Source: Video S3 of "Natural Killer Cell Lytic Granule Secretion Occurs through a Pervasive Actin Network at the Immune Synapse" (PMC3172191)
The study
The authors activate human NK-92 cells (an NK cell line) on glass coated with antibodies to NKp30 and CD18, which stands in for a target cell, and use high-resolution microscopy to ask how lytic granules are secreted relative to the actin network at the contact.

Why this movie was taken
It is part of testing a new live reporter of granule release, pHluorin-LAMP1. Green is pHluorin, a GFP variant that does not fluoresce at acidic pH and fluoresces at neutral pH, targeted to lytic granules. Red is LysoTracker Red, a dye loaded into acidic compartments, here lytic granules. Live two-colour TIRF microscopy, which shows only about the first 100 nm next to the glass. The view is a very small crop (about 25 pixels wide) around one granule. Actin is not labelled. Images every 30 s, played at 6 frames per second; the matching figure was filmed after 10 min of activation, but the movie's start time is not stated. No scale given.

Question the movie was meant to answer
How do the red and green signals at a single granule behave over time in an activated cell?

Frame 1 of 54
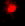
An NK cell kills by secreting lytic granules, which are secretory lysosomes whose membrane carries LAMP1 and whose acidic lumen stores perforin and granzymes, largely inactive at that pH. On a real target, activating receptors and integrins drive granules along microtubules to the synapse, where they must get through cortical actin before fusing with the plasma membrane. Here antibodies to NKp30 and CD18 on the glass replace the target, so the synaptic membrane lies flat against it. Fusion should open a pore, let protons escape and bring the lumen to neutral pH: LysoTracker would be lost as pHluorin-LAMP1 lights up and is exposed at the cell surface. The movie tests whether one granule makes that switch.

At this moment the granule is intact, acidic and already at the synaptic membrane. It holds LysoTracker strongly and lies within the roughly 100 nm that TIRF illuminates, while pHluorin shows no clear signal, as expected if the reporter is quenched in a sealed, acidic lumen. The dark reporter alone cannot prove it is present in this granule. Weaker LysoTracker signal beside it probably comes from other acidic compartments, some lying slightly deeper. Being this close does not show that the granule is docked or primed, and actin is unlabelled, so its path through the cortex cannot be seen.

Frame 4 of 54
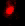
The granule stays sealed and acidic for these 90 s, held at the synaptic membrane without fusing. It keeps a strong LysoTracker load and gains no pHluorin signal, so there is no sign of protons escaping through a fusion pore. The proton-pumping V-ATPase presumably keeps the lumen acidic. The LysoTracker core looks saturated, so a small pH change could be missed.

The granule holds its place for the first minute, then shifts by a fraction of its own width in the last 30 s. Such a step could be a granule loosely tethered in the cortex, tugged by motors or actin, but drift of the whole cell would look the same. The weaker acidic compartments around it rearrange from image to image, probably as small vesicles move in and out of the TIRF layer. Proximity to the membrane has therefore not been enough, over this time, to trigger secretion.

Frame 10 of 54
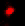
The granule is still sealed and acidic after three more minutes, and it now looks confined at the synaptic membrane. It stays within a fraction of its own width, so no sustained transport followed the earlier small shift. Tethering to the membrane or caging by cortical actin could both hold it like this, and without an actin label the movie cannot separate them. pHluorin-LAMP1 stays dark while LysoTracker remains strong, so there is still no sign of a fusion pore.

The LysoTracker footprint is widest 30 s into the interval and somewhat smaller by the end. That is probably a slight change in granule height within the steep TIRF field, an overlapping neighbour moving off, or bleaching. Partial loss of acidity is possible, but no pHluorin rise supports it. Fainter acidic compartments appear around the granule and vanish between images, with fewer beside it at the end, so they seem far more mobile than the granule itself.

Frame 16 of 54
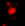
The granule remains sealed and acidic after another three minutes, but it is less immobile than it looked. It holds its place for most of the interval, then in the last 30 s shifts sideways by roughly a third of its width. A fainter acidic compartment beside it stays put during that step, if it is the same vesicle in both images, so local movement is more likely than whole-cell drift. A motor tug or a loosening of its tether or actin cage could produce this, though neither is labelled.

The granule's LysoTracker footprint shrinks, recovers and then drops to its smallest of this interval. That recovery argues against bleaching as the main cause of the earlier dimming; small changes in height or overlapping neighbours fit better. The latest drop could be the same, or some loss of acidity. With pHluorin-LAMP1 still dark, there is no evidence of a fusion pore, while other acidic compartments keep coming and going around it.

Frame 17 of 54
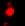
The granule is still sealed and acidic, and its LysoTracker signal recovers within 30 s, being broader and more strongly saturated than before. The drop in the last image was therefore probably not a lasting loss of acidity. More likely the granule moved slightly closer to the membrane, into the stronger part of the TIRF field, or a small acidic vesicle now overlaps it. pHluorin-LAMP1 stays dark, so nothing indicates a fusion pore.

The granule also steps back by about a quarter of its width, reversing part of the sideways step it made 30 s earlier, while the two fainter acidic compartments on either side shift slightly the other way, if they are the same vesicles. Whole-cell drift would carry all three together, so this supports local movement. An out-and-back pair of steps suggests a granule jostling within a loose tether or actin cage, perhaps pulled by motors, rather than one being transported or rigidly docked. Images 30 s apart cannot show the path between positions.

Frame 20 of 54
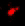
The granule is still sealed and acidic, with no pHluorin-LAMP1 signal to indicate a fusion pore. It holds its place for the first minute, so the two earlier sideways steps did not become sustained transport, as expected if a tether or actin cage confines it.

The traffic around it is faster. One acidic neighbour brightens until its LysoTracker signal touches the granule's, then fades over the next minute, probably by moving briefly closer to the membrane and away again. In the last 30 s the granule's footprint narrows and stretches toward a small acidic spot on its other side, where only a faint spot lay slightly farther off before. This could be a vesicle passing or contacting the granule, or membrane pulled out of it as a tubule; at this resolution, simple overlap is just as likely. The narrowing resembles the earlier dip that reversed, so a change in height is more likely than deacidification.

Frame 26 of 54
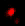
The granule stays sealed, acidic and confined at the synaptic membrane for another three minutes, with no further sideways step like the earlier two. Its LysoTracker footprint swells, shrinks to its narrowest midway, then partly recovers, while pHluorin-LAMP1 stays dark. Beneath these swings there is a lasting decline: the strongly labelled core now averages about half its size in the first minutes. The granule has probably settled slightly deeper in the TIRF field or lost some dye by bleaching. Slow partial deacidification is less likely, and a fusion pore unlikely, since it should light the reporter.

The link to the small acidic neighbour is gone within 30 s. A separate spot then lies farther out and fades over the next minute or so. If it is the same vesicle, it passed by or briefly touched the granule; a tubule that pinched off remains possible, but a lasting bridge does not.

Not all neighbours are fleeting: one acidic compartment, or successive ones, flickers near the same site until it almost vanishes in the last 30 s. Another appears on the opposite side then, probably rising into the TIRF layer.

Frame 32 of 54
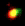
The granule has very probably begun to fuse with the synaptic membrane. For two and a half minutes it stayed confined and acidic with pHluorin-LAMP1 dark, while its LysoTracker footprint shrank a little further. Then, within 30 s, the reporter becomes bright over most of it. A fusion pore letting protons out would unquench pHluorin this abruptly.

LysoTracker does not fall as I expected but surges. Its signal at the site more than doubles, with a core as large as any seen so far, and the granule shifts by about a quarter of its width. The acidic neighbour does not brighten, so the surge is local. Bleached or lost dye could not return like this, so the earlier dimming was probably not only dye loss. The granule may have been drawn suddenly against the membrane as it fused, or a second acidic granule may now overlap it; relief of dye self-quenching is another guess.

The pHluorin signal reaches past the granule on one side, perhaps as LAMP1 spreads into the plasma membrane. A neighbouring vesicle fusing there, or a neutral one arriving, remains possible, and imperfect alignment of the two channels may add to the offset.

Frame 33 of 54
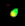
The granule is now losing its acid content, the other half of the switch expected from fusion. Within 30 s about 70% of the LysoTracker signal at the site disappears, its surge included, while pHluorin-LAMP1 keeps about three quarters of its signal and a saturated core. A granule sinking out of the TIRF layer would dim both signals alike, so proton and dye escape through a pore fits better, though a small retreat from the membrane or departure of an overlapping acidic granule could contribute. The acidic neighbour also fades, but it has flickered before.

The remaining LysoTracker lies toward one side of the pHluorin spot. The two channels were offset in the same direction when the reporter lit, so this may be misalignment rather than dye lost from one side first. Bleed-through is unlikely, because some of the brightest pHluorin has little LysoTracker with it.

The dim outlying pHluorin patch has gone, leaving one compact spot. Some LAMP1 may have spread into the plasma membrane until too dilute to see, while most stays behind; a narrow pore, incomplete collapse or a membrane barrier could retain it. A second fusing vesicle alongside remains possible.

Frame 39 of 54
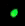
The granule has now lost nearly all its acid-trapped dye, completing the two-signal switch expected of fusion. The LysoTracker left after the first sharp drop is still strong 30 s into the interval, falls over the next minute, flickers, and is almost gone by three minutes, while pHluorin-LAMP1 stays bright. Bleaching may add to this but fits poorly as the main cause: the granule's dye signal only about halved over the 15 minutes before the reporter lit, and has now nearly vanished in under four. The acidic neighbour also nearly vanishes, though it has flickered throughout.

Most dye thus went within 30 s of the reporter lighting, with a tail of minutes. The tail could be dye held back by a narrow pore or bound to the dense granule core; an overlapping acidic granule leaving or fusing later remains possible.

The fused granule is now nearly immobile, its pHluorin spot holding position to within a small fraction of its width, where the intact granule had shifted from image to image. Fusion has probably anchored it. LAMP1 neither disperses nor goes dark, so it probably remains in incompletely collapsed or corralled membrane. In fibroblast lysosomes, restricted fusion pores likewise keep membrane proteins from diffusing away [PMC439782]. Saturation could hide slow loss of LAMP1. With no cargo labelled, perforin release is inferred, and neutralisation without a pore is not strictly excluded.

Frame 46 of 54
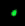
The fused granule is now slowly losing pHluorin-LAMP1 signal from one compact site, about seven minutes after the reporter lit. The pHluorin footprint shrinks gradually over these three and a half minutes, with a clearer step in the last 30 s, and its total signal falls by nearly half without any change of place. Its core has been saturated, so the true loss may differ. LAMP1 may be leaking into the plasma membrane and becoming too dilute to see, or being retrieved by endocytosis. Bleaching, retreat from the TIRF layer or partial reacidification could also contribute. No spreading halo appears, so the membrane has not flattened and dispersed quickly, and some barrier or incomplete collapse still seems to hold it.

The last LysoTracker trace rises slightly, then fades within about two minutes and does not return. That argues against resealing with full reacidification, though dye might be too scarce to reload: acidic neighbours are now barely detectable too.

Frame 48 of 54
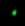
The fused granule keeps losing pHluorin-LAMP1 signal in place, about eight minutes after the reporter lit. Its footprint narrows a little and, in the last 30 s, most of its interior dims, leaving one bright core. This is clearer evidence of falling signal than shrinkage alone. The granule stays where it was, and no halo spreads from it, so slow leakage of LAMP1 into the plasma membrane, local retrieval or bleaching fits better than sudden collapse. Partial reacidification or retreat from the TIRF layer remains possible.

A very faint pHluorin spot appears just beyond the granule and persists for both images. It could be a little LAMP1 escaping or a small retrieved vesicle, but it is near the detection limit.

Farther off, a dim acidic compartment appears and is gone 30 s later, probably dipping into the TIRF layer. Some LysoTracker therefore remains detectable in the cell, which weakens my suggestion that bleaching or dye scarcity explains its absence from this granule.

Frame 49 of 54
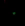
The fused granule abruptly loses most of its remaining pHluorin-LAMP1 signal, about eight and a half minutes after the reporter lit. Within 30 s its bright core falls to a faint, smaller spot at almost the same site, so sideways transport does not explain the loss. I favoured slow leakage, local retrieval or bleaching over sudden collapse, but steady leakage or bleaching cannot easily account for a drop this steep, although display contrast may exaggerate it.

The retained membrane may finally have flattened, letting LAMP1 diffuse away and become too dilute to see. No halo is caught, but free spread could finish between images. Endocytic retrieval, with retreat from the TIRF layer or reacidification, fits equally well. LysoTracker does not return to the granule, which gives no support to reacidification but cannot exclude it.

The faint pHluorin spot beside the granule has also gone, while a dim acidic compartment appears farther away. That makes complete loss of focus unlikely, though a partial shift remains possible.

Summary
NK cells kill by secreting acidic lytic granules through the synaptic membrane. Here antibodies to NKp30 and CD18 stand in for the target. Counting from the first image, one granule sat at that membrane, acidic and with pHluorin-LAMP1 dark, for about 15 minutes. It jostled locally, stepping sideways at about 7.5 minutes and partly back at 8, while smaller acidic compartments came and went. Its LysoTracker signal roughly halved over this wait.

Between 15 and 15.5 minutes the reporter lit abruptly, as expected if a fusion pore let protons escape. LysoTracker surged to more than twice its previous level in the same image, lost about 70% by 16 minutes and was nearly gone by 19 minutes. The reporter then stayed compact and almost immobile, suggesting that LAMP1 was retained in incompletely collapsed or corralled membrane. Its signal declined, slowly by 22.5 minutes and steeply between 23.5 and 24 minutes. A faint spot lingered, changing shape, and was gone in the last image at 26.5 minutes. Late membrane flattening, endocytic retrieval, movement out of the TIRF layer or reacidification could explain the drop. Fusion is inferred; cargo release was not seen.

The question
The granule starts LysoTracker-positive and pHluorin-dark (frames 1 to 31), becomes positive for both within one 30-second interval (frame 32), then loses LysoTracker over about three and a half minutes, most of it in the first 30 s, while pHluorin persists (frames 33 to 39). pHluorin finally fades, drops steeply and disappears (frames 46 to 54). The movie answers clearly how the signals behave at this site: an abrupt gain, then a slower, overlapping loss. It only partly shows that they report secretion by one granule. The LysoTracker spot itself moved when the reporter lit, and the small remaining offset between the channels has the same direction at two granules in Video S4, so misalignment probably explains much of it; a second granule remains possible. Those two granules also switch from LysoTracker to pHluorin, so the order is not unique to this one, but three cannot show how typical it is.

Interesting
1. LysoTracker surges as the reporter lights, then mostly vanishes within 30 s, leaving a tail of minutes. Neither Video S4 granule shows a surge at one image per minute. The granule may have been drawn to the membrane, or an acidic granule overlapped it; the tail may be dye held by a narrow pore or the dense core. The time course is fairly secure, the causes are not. Faster imaging with labelled granzyme and different-sized extracellular dyes would test pore size and cargo release.

2. pHluorin-LAMP1 stays compact and nearly still for about eight minutes, then drops steeply. One Video S4 granule kept its reporter in place for well over ten minutes, with a clear downward step. Incomplete fusion of NK granules has been described, perhaps aiding membrane recycling [PMC3831147]. Retention is fairly secure; its ending is not. Brief external acidification would identify surface-exposed reporter, photobleaching recovery would test LAMP1 exchange, and labelled clathrin or dynamin would test retrieval.

3. The granule waits about 15 minutes at the membrane, jostling, without fusing. In voltage-clamped cytotoxic T cells, fusing granules dwelt 28.5 s on average and 239 s at most, also alternating near-immobility with brief movement [PMC4546685]; in NK cells, arrival at the synapse does not compel degranulation [PMC5835143]. A loose actin cage or missing priming step could explain the wait. The wait is clear, the cause a guess. Labelled actin and Munc13-4, with acute actin or myosin IIA inhibition, could separate these.

